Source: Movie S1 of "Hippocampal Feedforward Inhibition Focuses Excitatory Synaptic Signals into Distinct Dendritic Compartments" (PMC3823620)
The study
The authors fill single CA1 pyramidal cells in acute hippocampal slices from GAD67-GFP heterozygous knock-in mice (P21-32) with the voltage-sensitive dye JPW-1114, withdraw the pipette, and image membrane potential in dendrites after electrical stimulation of Schaffer collaterals in stratum radiatum (SR).

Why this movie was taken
It compares one cell before and during bath application of bicuculline (bic, 20 µM), a GABA-A receptor antagonist. Top left: two-photon reconstruction, scale bar 50 µm; the box marks the imaged field, apical dendrite according to the linked figure. Top right: optical traces, control black, bic red; dashed lines mark 20 and 120 ms, the small tick apparently the stimulus. Bottom: control (left) and +bic (right), grey dye fluorescence with ΔF/F overlaid; red is positive (depolarization), blue negative (hyperpolarization). Colour scales differ: -2.5 to 1.1% and -0.1 to 1.6%. The clock runs from 20 to 120 ms; camera rate was 500 Hz, so playback is greatly slowed. Whether frames are interpolated is not stated.

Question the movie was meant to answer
Does blocking GABA-A receptors change the sign, spatial distribution or time course of the dendritic voltage response to stimulation, and if so, how?

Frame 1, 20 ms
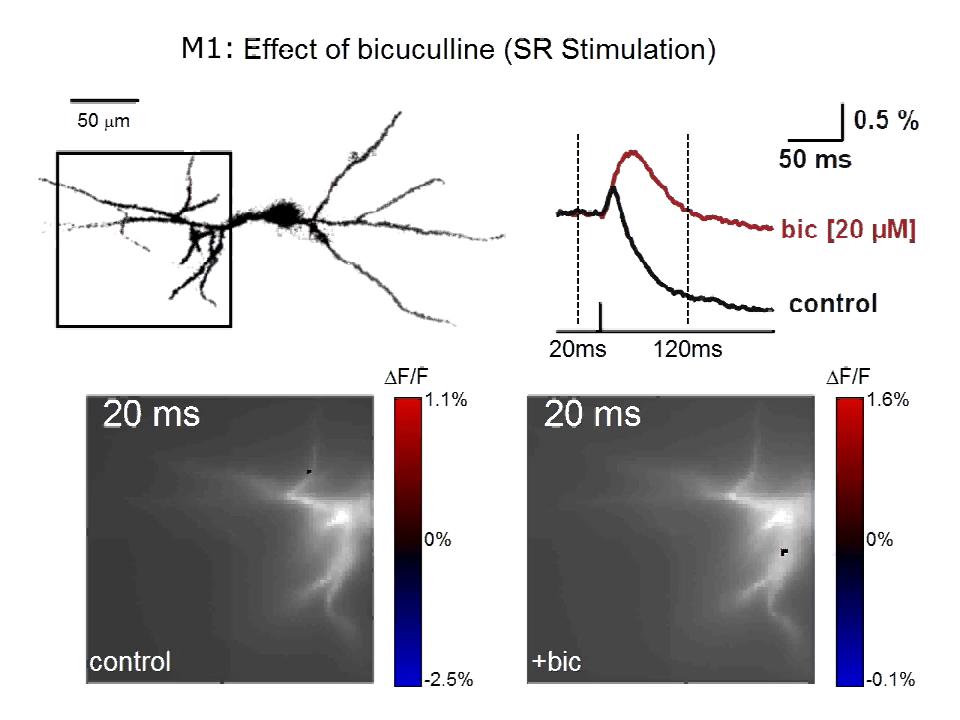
A CA1 pyramidal neuron gathers Schaffer collateral input on its apical dendrites, here the trunk and oblique branches inside the boxed field, while the soma and basal dendrites lie outside it. In CA1 generally, these axons release glutamate, which opens AMPA and NMDA receptors and depolarizes the dendrite. They also excite interneurons, which release GABA about one synapse later, and an electrical shock can recruit interneuron axons directly. GABA-A receptors then pass chloride, shunting the excitation and, if the chloride reversal potential is below rest, hyperpolarizing the membrane. Bicuculline removes this fast component but spares GABA-B receptors, so comparing the same dendrites before and during the drug should show what GABA-A inhibition contributes.

For now the dendrites are at rest in both conditions. The stimulus tick falls about 20 ms later, both traces are still flat at this time, and only an isolated near-zero spot appears on each map, probably noise crossing the display threshold. The grey glow shows where dye has loaded the branches, not their voltage. The plotted traces already show control turning negative after a brief depolarization and bicuculline leaving a larger, longer one; where along the branches this happens remains to be seen. Because the colour scales differ, sign and timing compare more safely than intensity.

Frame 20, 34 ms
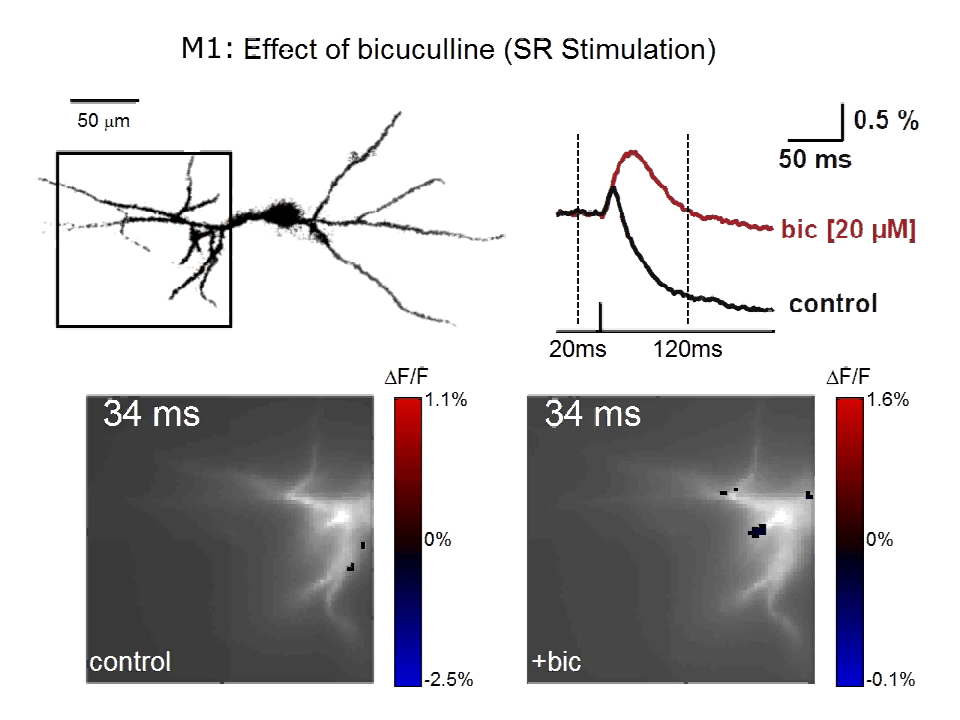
The dendrites are still at rest in both conditions, since 34 ms falls about 6 ms before the stimulus tick and both traces remain flat. Most of the few near-zero or slightly negative spots change place from sample to sample. In control, one small spot returns on the same proximal oblique at 26, 30 and 32 ms, but it does not spread along the branch and nothing has been stimulated yet, so a noisy patch of weakly fluorescent or moving background is more likely than a synaptic event. Even the larger patch in bicuculline, next to the proximal trunk, is probably baseline noise, made easier to see by a negative scale that ends at only -0.1%.

This quiet baseline shows that blocking GABA-A receptors has not set off an epileptiform-like depolarization here in the moments before the shock, although disinhibited hippocampal networks can produce them. It does not show that resting potential is the same in both conditions: ΔF/F reports change from each recording's own baseline, so a steady shift from losing tonic GABA-A current would be invisible.

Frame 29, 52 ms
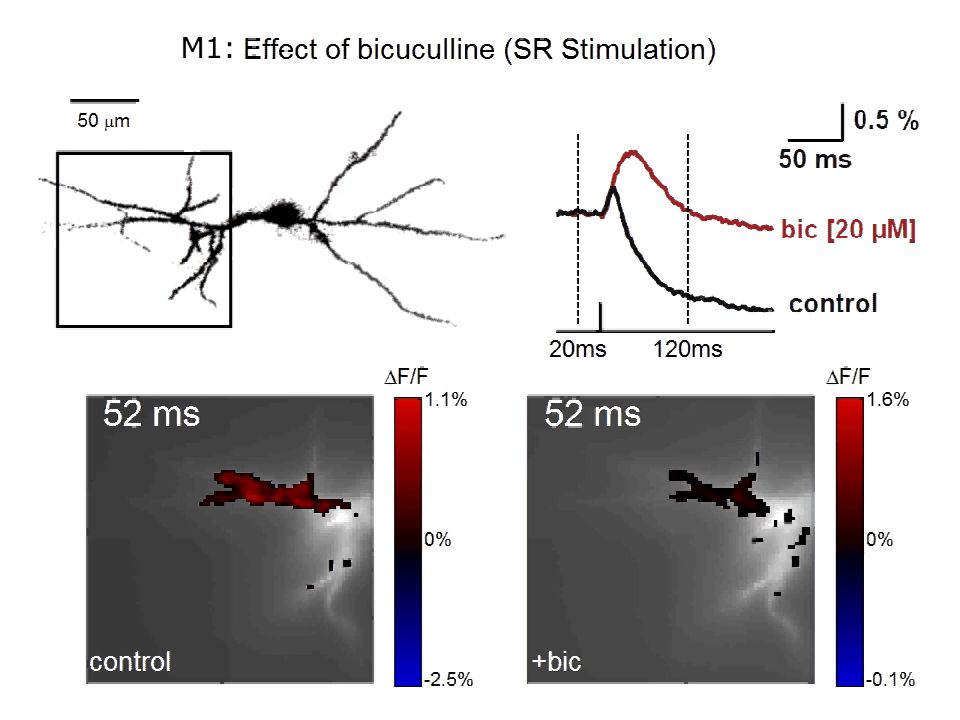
The Schaffer collateral input has now depolarized the apical dendrite in both conditions, about 12 ms after the stimulus tick. The averaged traces begin to rise 3-4 ms after the tick. On the maps, positive ΔF/F first gathers in scattered, near-zero spots along the distal trunk at about 48 ms, then by 52 ms fills that trunk, its fork and the base of a side branch. This is probably an EPSP carried mainly by AMPA receptors. Because it appears without bicuculline too, GABA-A inhibition has not cancelled it, as expected if much of that inhibition arrives a synapse later.

Whether losing inhibition has already enlarged the EPSP is less clear. The averaged trace with bicuculline has pulled ahead, at about 0.5% ΔF/F against 0.3% in control, which is near its peak. Yet the distal trunk itself still shows more signal in control, roughly 0.4% against 0.1%, even after allowing for the two scales. The region behind the traces is not stated and weak signal may go undrawn on the maps, so the early size comparison is unsafe. A trace split this soon would need inhibition within about 10 ms, from quickly recruited or directly shocked interneurons.

The proximal obliques show only baseline-like specks. Active synapses may lie more distally, or background fluorescence there may dilute ΔF/F.

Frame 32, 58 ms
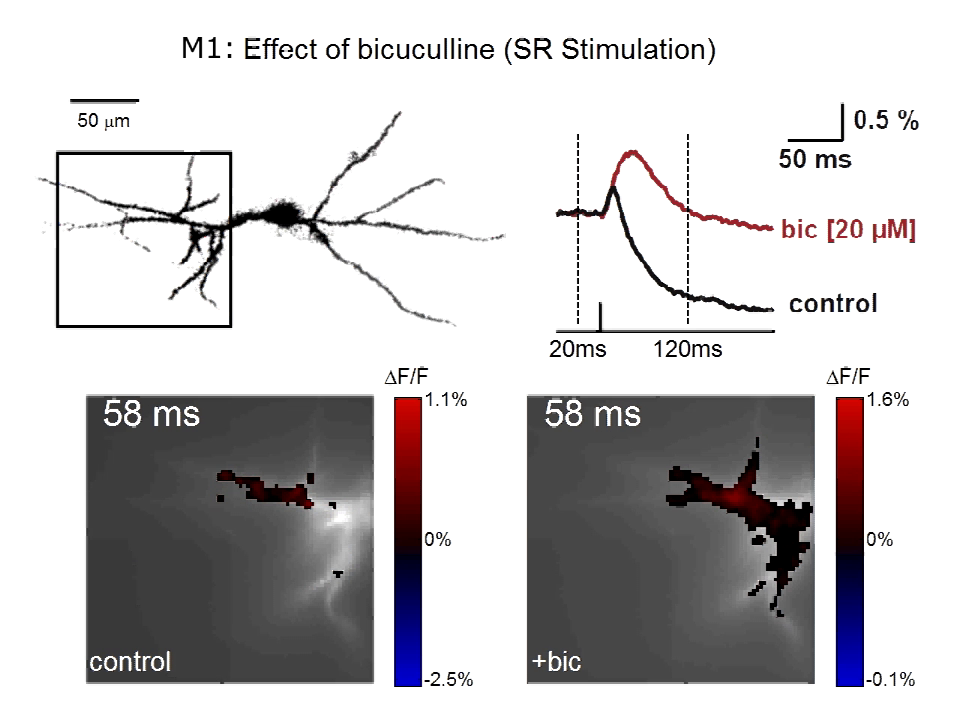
GABA-A inhibition now appears to be cutting the EPSP short. In control, depolarization of the distal trunk peaks around 54 ms, then fades and retreats from the fork and side branch by 58 ms, about 18 ms after the stimulus. With bicuculline, the same branches keep depolarizing, most strongly where the side branch joins the trunk. This divergence after a shared onset fits GABA-A conductance arriving slightly later than excitation. The control trunk is still positive, so shunting alone could explain its fall; hyperpolarization is not yet visible.

Under bicuculline, weak depolarization also fills the proximal trunk and obliques as scattered patches merge between 54 and 58 ms. Charge may be spreading from the distal trunk, or local synapses may be contributing; a growing signal crossing the display threshold would look similar. The gradual rise gives no sign of a dendritic spike. Inhibition therefore probably limits the EPSP's reach as well as its duration.

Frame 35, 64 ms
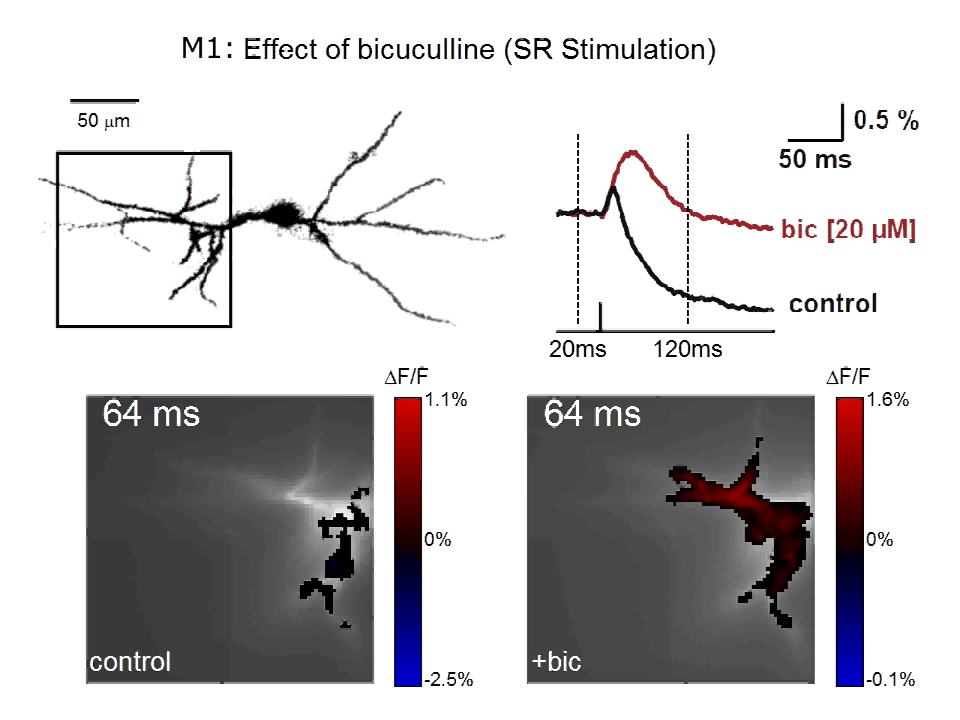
In control, the dendrite's response is switching from excitation to inhibition, about 20-24 ms after the stimulus. The distal trunk loses its last depolarization by 60 ms. Near-zero to slightly negative ΔF/F then appears in the proximal trunk and obliques at 62 ms and spreads along them by 64 ms, just after the plotted trace crosses baseline. The signal is still weak, but its steady growth along connected branches sets it apart from the earlier specks. Shunting alone could end the EPSP but not drive the membrane below rest, so outward current, probably GABA-A chloride current, is now likely. The proximal branches may lead because inhibitory synapses act there or near the soma, or because lingering excitation offsets inhibition distally.

With bicuculline, the same proximal branches instead become more depolarized and the distal trunk strengthens further. This opposite sign in the same dendrites supports GABA-A receptors as the source, since slower GABA-B currents would be spared.

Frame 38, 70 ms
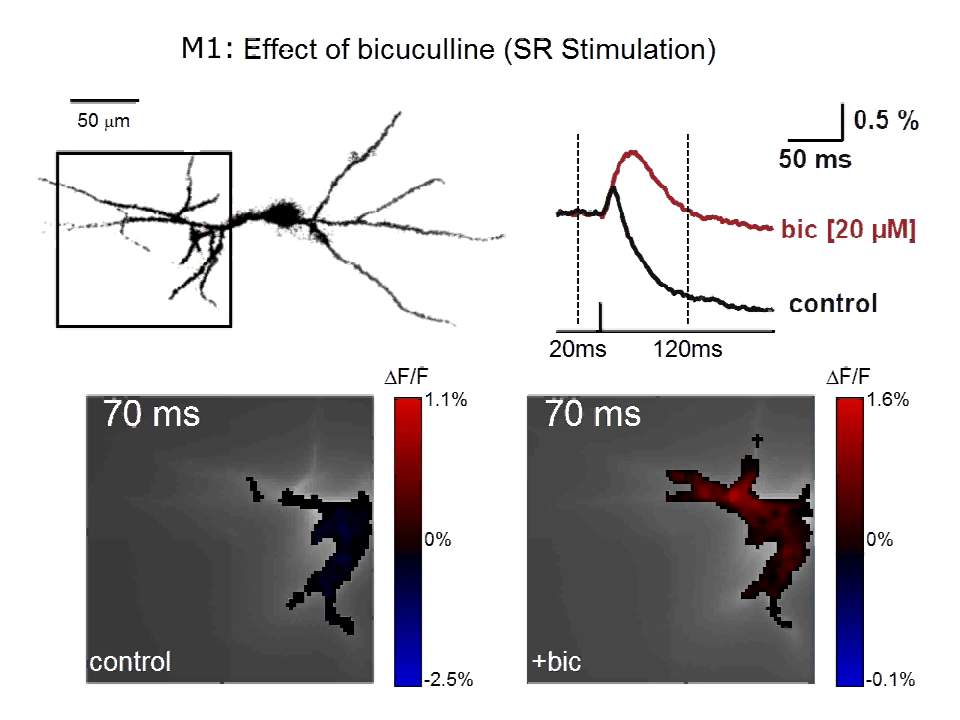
In control, GABA-A inhibition is now probably hyperpolarizing the proximal apical tree as a whole. Between 64 and 70 ms, separate patches join along the trunk and obliques and become more negative. Near-zero to weakly negative signal also extends into the distal trunk, which the EPSP had depolarized. This proximal-to-distal order fits inhibitory current entering near the soma or proximal dendrites and spreading passively, but decay of distal excitation over more widespread inhibition would look similar.

With bicuculline, the EPSP is at about its peak, roughly 28 ms after the stimulus against about 12-14 ms in control. Depolarization remains strongest at the distal branch point, and the obliques strengthen slightly. Slow NMDA current, which inhibition would normally curtail, may prolong it; so may extra firing by disinhibited neighbours. Some bicuculline salts also block SK potassium channels, so not all the extra depolarization need come from lost GABA-A current.

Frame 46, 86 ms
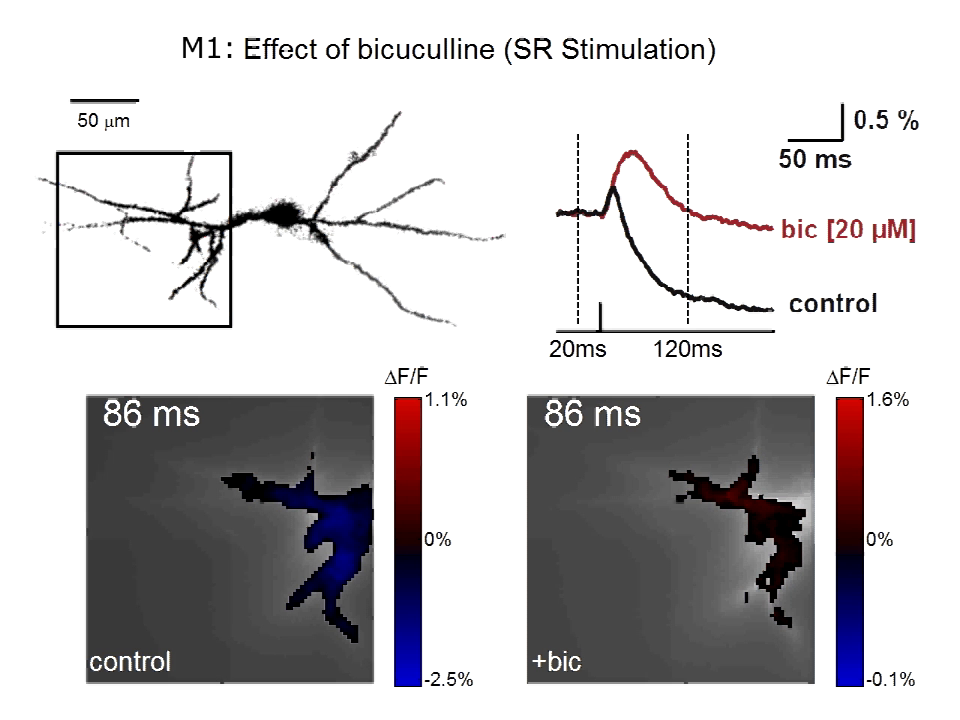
In control, inhibitory current keeps outlasting the EPSP, so hyperpolarization deepens steadily in the proximal trunk and obliques. It also fills in along the distal trunk and reaches the side-branch base, where the signal stays weak and patchy. This weakens my suggestion that passive spread alone set the proximal-to-distal order. The distal trunk lies only tens of micrometres away, a distance voltage should cross in a few milliseconds, yet it trails by more than 10 ms. Fading distal excitation, weaker inhibition there, or a slowly growing signal crossing threshold is more likely.

With bicuculline, the EPSP is now decaying across the same branches. The obliques fade toward baseline and break into patches, while the distal branch point stays most depolarized. Closing glutamate receptor channels and outward leak could explain this; GABA-B current may be starting, but no hyperpolarization shows it yet. The opposite sign 46 ms after the stimulus makes prolonged GABA-A current the likely main source of the control response, although GABA-B current could be masked by the larger EPSP.

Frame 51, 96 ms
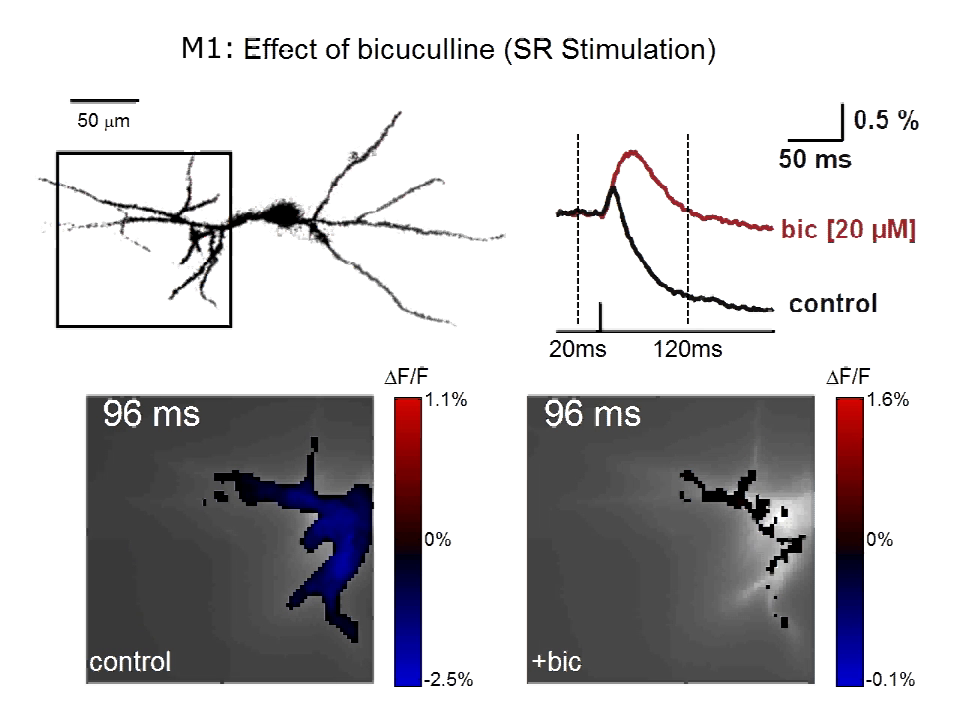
With GABA-A receptors blocked, the EPSP is well into its decay about 56 ms after the stimulus, but the dendrite is not back at rest: the averaged trace still reads about +0.4% ΔF/F, nearly half its peak. Depolarization breaks up in the proximal obliques first, from about 88-90 ms, while the distal trunk and its branch point stay weakly positive until about 94 ms, then fall to near zero on the map. Weak depolarization evidently goes undrawn, so the map exaggerates the return to rest. Since the distal branch point had depolarized most, a similar decay everywhere would leave it last, so slower channels there are not required. Closing AMPA and NMDA channels plus leak probably suffice. GABA-B current could help, but no branch has hyperpolarized yet.

In control, inhibition still drives the same branches further below rest. Hyperpolarization deepens by roughly another 20-30% in the proximal trunk and obliques over 10 ms, and becomes stronger and more continuous in the distal trunk and side branch, although the flickering edges are near threshold. Such slow deepening could reflect prolonged GABA-A current with added GABA-B current; dye bleaching could also contribute, but would need to differ greatly between conditions to explain the wide gap between the traces.

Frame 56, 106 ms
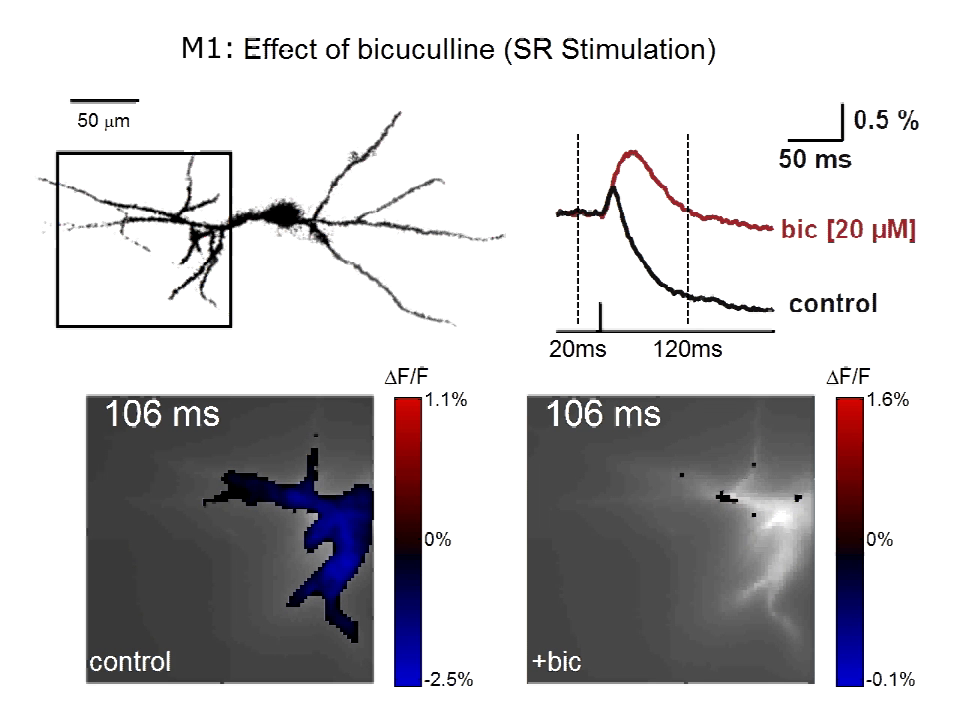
With GABA-A receptors blocked, the EPSP drains further, leaving the averaged trace at about +0.2% ΔF/F, roughly a fifth of its peak, about 66 ms after the stimulus. On the map, near-zero patches flicker and disappear from the proximal obliques by about 104-106 ms, leaving only a remnant along the distal trunk near its branch point, where depolarization had been strongest. Branches without overlay are therefore probably still slightly depolarized below the display threshold. No branch shows clear hyperpolarization, so any GABA-B current remains too weak to outweigh the residual excitation.

In control, the same dendrites keep hyperpolarizing, but more slowly. The averaged trace drops by only about 10% in this interval and the proximal trunk and obliques by somewhat more, while the distal trunk fills in a little. This slowing suggests that outward synaptic current is approaching balance with the membrane's pull back toward rest, without having reached it. GABA-A current remains the likely main source, but persistence this long leaves room for GABA-B current or a slow dye-signal drift. Bicuculline's decline toward baseline argues against a similar drift explaining most of it.

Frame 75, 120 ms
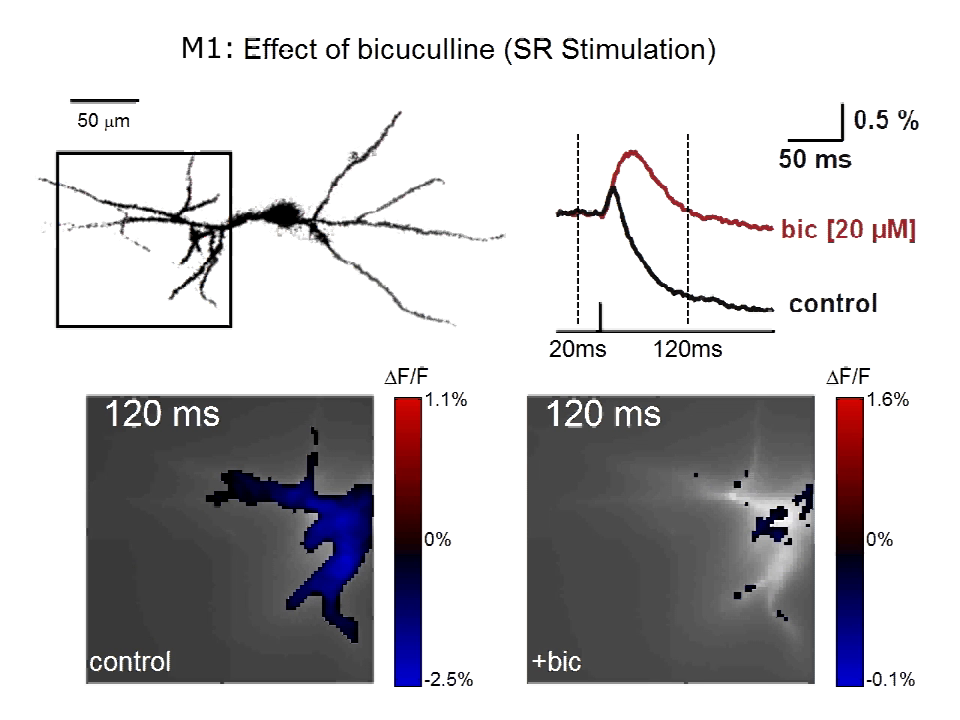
With GABA-A receptors blocked, the dendrite reaches baseline about 80 ms after the stimulus and may be starting to go slightly below it. The last near-zero remnant on the distal trunk disappears after about 112 ms. Weakly negative patches then gather around the proximal trunk and oblique bases through 120 ms. They are well within the -0.1% limit of the scale and resemble the pre-stimulus specks, but they grow as the averaged trace comes down to baseline.

In control, hyperpolarization deepens only slightly more, leaving the traces a little over 1% ΔF/F apart. Beyond 120 ms, both plotted traces sink by similar small amounts, about 0.2%, suggesting a shared slow process such as GABA-B current, potassium current or dye bleaching. That process is too small to explain the gap.

In this cell, then, GABA-A inhibition probably shortens the EPSP, restricts its spread and reverses the later response along the same branches. Without a drug washout, slow drift between recordings or bicuculline's potassium-channel effects remain possible contributors.

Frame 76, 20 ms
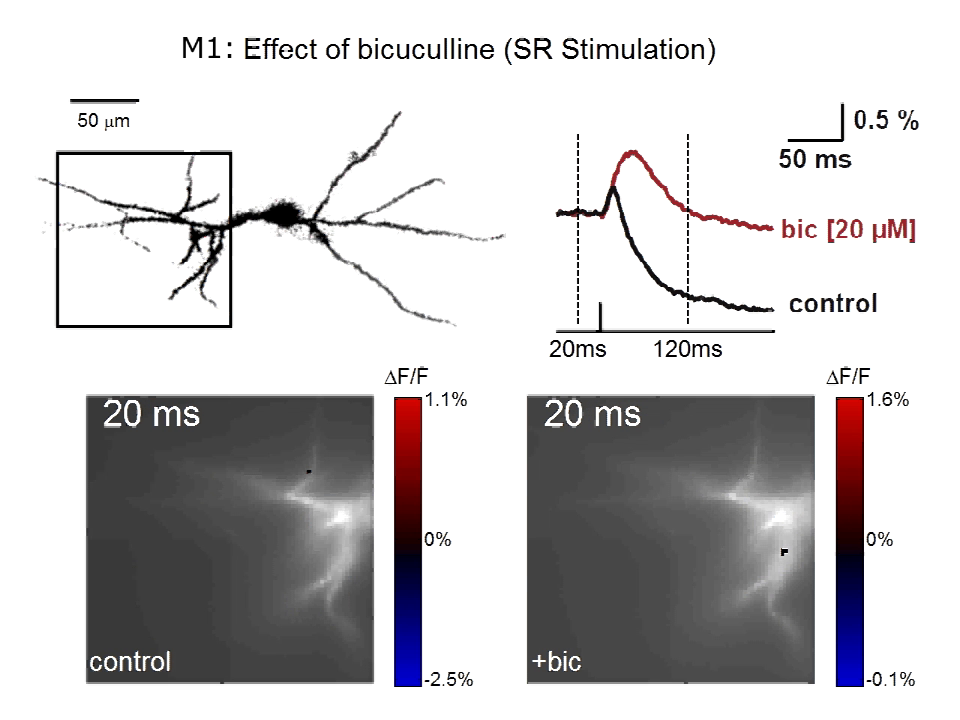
The dendrite has not recovered from inhibition here: the clock has jumped from 120 back to 20 ms, so the movie is replaying the pre-stimulus baseline. The single near-zero specks, one by the control side branch and one by the proximal branches in bicuculline, sit where they did at the first 20 ms frame, which fits the same recording rather than a new stimulus. The sudden loss of hyperpolarization along the control branches therefore says nothing about how fast GABA-A channels close or chloride gradients recover.

The return to rest in control was never captured. The plotted control trace flattens over its last 20 ms or so but shows no recovery when it ends, nearly 160 ms after the stimulus. GABA-A receptors alone might hold it there: in CA1 slices, Schaffer collateral stimulation evokes GABA-A currents that decay with a time constant near 280 ms in cells clamped at 0 mV, with GABA-B current blocked (PMC2814005). GABA-B current may still add to the late phase. Steady bleaching is a weaker explanation, since both traces are flat before the shock, unless drift was already subtracted. The early divergence of the traces, roughly 10-12 ms after the stimulus, remains the strongest evidence for GABA-A inhibition.

